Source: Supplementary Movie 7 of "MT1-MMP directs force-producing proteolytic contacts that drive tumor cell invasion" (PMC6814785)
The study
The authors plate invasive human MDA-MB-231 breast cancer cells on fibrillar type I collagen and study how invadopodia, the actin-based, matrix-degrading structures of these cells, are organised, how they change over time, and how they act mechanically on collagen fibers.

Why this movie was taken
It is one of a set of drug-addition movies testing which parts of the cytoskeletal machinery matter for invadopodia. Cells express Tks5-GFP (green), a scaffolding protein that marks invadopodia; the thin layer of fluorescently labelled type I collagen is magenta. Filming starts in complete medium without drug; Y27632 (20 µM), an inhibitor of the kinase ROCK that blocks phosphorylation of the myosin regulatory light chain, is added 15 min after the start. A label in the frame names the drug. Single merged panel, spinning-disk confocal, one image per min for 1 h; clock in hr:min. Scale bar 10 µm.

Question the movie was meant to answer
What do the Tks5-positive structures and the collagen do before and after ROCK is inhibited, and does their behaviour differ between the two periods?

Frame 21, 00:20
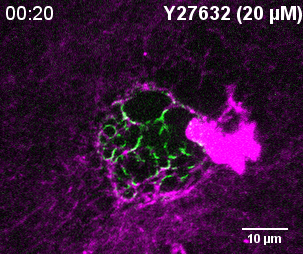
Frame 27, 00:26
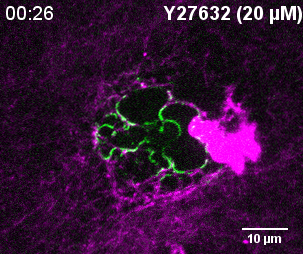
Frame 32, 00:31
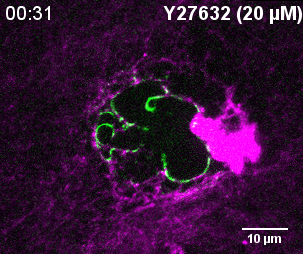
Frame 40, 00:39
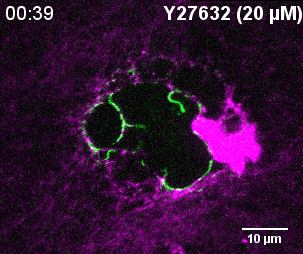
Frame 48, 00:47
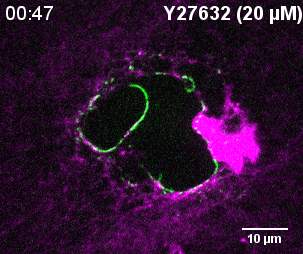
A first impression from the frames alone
A one-end-anchored Tks5 strand repeatedly bends, swings, coils and rejoins the rim over about 17 min. Seen: the strand is a closed curl at 00:29, opens to a hook, lies nearly straight by 00:32, swings down into the cleared space at 00:36-00:37, forms an S at 00:39 and a loop at 00:41, kinks at 00:42, leaves an isolated piece at 00:44, and is a small loop on the rim at 00:46. Bending changes sign and does not settle to one rest shape, so passive recoil of a cut fiber explains it poorly. Inference: actin assembly along a flexible fiber with no second anchor could drive active buckling, making the strand a self-bending invadopodium. Membrane flow or motion in z could also move it. ROCK is inhibited here, so ROCK-driven contraction is an unlikely driver, but residual myosin activity was not measured.

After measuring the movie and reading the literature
A cut invadopodium strand keeps bending both ways
After a Tks5-coated collagen strand came loose at one end, it did not simply spring back and stop but curled, straightened, bent the opposite way and curled again over about ten minutes; what moves it is untested.

The bending is real; its cause is not tested. The needed test, stopping actin assembly after a strand is free, cannot be made from these movies: neither cytochalasin D nor CK-666 shows a freed strand.

Beneath these cells, invadopodia coat collagen fibres with Tks5 and branched actin and push them into widening rings. When proteolysis cuts a fibre, the source paper describes recoil that slows to a plateau in about five minutes. One of two strands released in the ROCK-inhibitor movie does something else.

In frames 25-29 it is part of a longer folded arc, and faint Tks5 links hold it until about frame 31. From frame 32 to frame 44 it has one visible anchor. It goes from hook to straight, bows the other way, swings into the opening, passes through an S and curls again. Signed turning is -158 degrees at frame 32, +19 to +102 in frames 33-39 and -123 to -225 in frames 40-42. Its total Tks5 and the position of a collagen fragment near its tip are nearly kept, and reference regions move less than a pixel. The tip is fastest 6-10 minutes after release, unlike a decaying recoil.

The second strand speaks against a general rule: released at frame 50, it jumps once and then stays almost still for eleven minutes, although it also carries Tks5.

In untreated Movie 2, one loose Tks5 fragment clearly flips from cup to arch with its axis, length and Tks5 content nearly steady; a second probably flips, but it also turns. These pieces show no clear collagen and may differ in kind. They suggest that the behaviour does not depend on Y27632. An arc under blebbistatin sweeps one way only, and Movie 1 shows no such strand.

Continuing actin assembly on a fibre no longer held at both ends is the reading I prefer, at about even odds. The authors' model makes the straight state metastable; side-switching is my extension, and the model also asks for forces at both ends of a finite arc. Unseen membrane or cortical flow remains possible, and partial tilt in z is likely, since projected length drops 15-20% when straight.

The clearly one-ended period is about 12 min, not 17, and rejoining the rim is not shown.

Supplementary Fig. 7c shows this very cell at 20-min steps, which leaves out the sequence. The paper reports rupture and recoil but, in what I read, not two-way bending. Four short searches found no match.

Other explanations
1. Passive strand moved by ventral membrane, cortical flow or unseen links (about 0.25). For: the base shifts, the membrane is unseen, and the lower Movie 2 fragment drifts about 7 px while flipping. Against: a stub about 5 um to the left stays nearly still in frames 33-43. Not excluded.

2. Tilt or rotation in z faking the reversal (about 0.12). For: projected length falls 15-20% and the tip thickens when straight at frames 33-34. Against: intensity is kept, an S appears, and the reversed bend (at most +102 deg) is not a mirror of the hook (-158 deg or more), so a rigid turn fails. Partial tilt is likely.

3. Passive viscoelastic recoil only (about 0.1). For: the frame 31-33 swing follows loss of links, and the second strand behaves so. Against: published mean recoil rises to a plateau by about 5 min; here motion is fastest 6-10 min after release and the sign changes twice.

4. Drift, splice or display artefact: excluded for this size of motion.

5. ROCK/myosin: unlikely as a requirement, as ROCK is inhibited here; residual myosin was not measured.

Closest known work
PMC6814785 (source; opened) is nearest. Same: actin-linked bending of Tks5/collagen fibres, proteolytic rupture, recoil. Left as new: late, two-way bending after release in 1 of 2 strands, and the flip of a loose fragment in another cell.

PMC7480108 (same group; passages opened). Same: dynamic, collagen-remodelling TKS5 invadopodia, curvature tied to force. Differs: no released strand bending both ways in the passages read.

PMC10709148 (abstract only): invadosomes on bent fibril segments; nothing on loose strands in the abstract.

PMC3281059 (abstract only): Arp2/3-driven motion of nanofibres in vitro.

Four searches; no match, but limited to open abstracts.

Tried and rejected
First tracing script failed on a missing module and was rerun. Frames 28-31 trace ambiguously where the strand folds or touches links; frame 43 was not used for curvature. Peak-curvature values of a check were discarded as noisy. The Movie 2 upper fragment's sign jump between frames 36 and 37 is an axis turn, not counted. Which side of the collagen carries Tks5 was not tested (0.22 um pixels, channel registration unknown). Looked for a freed strand under cytochalasin D and CK-666 as the key test: none found.

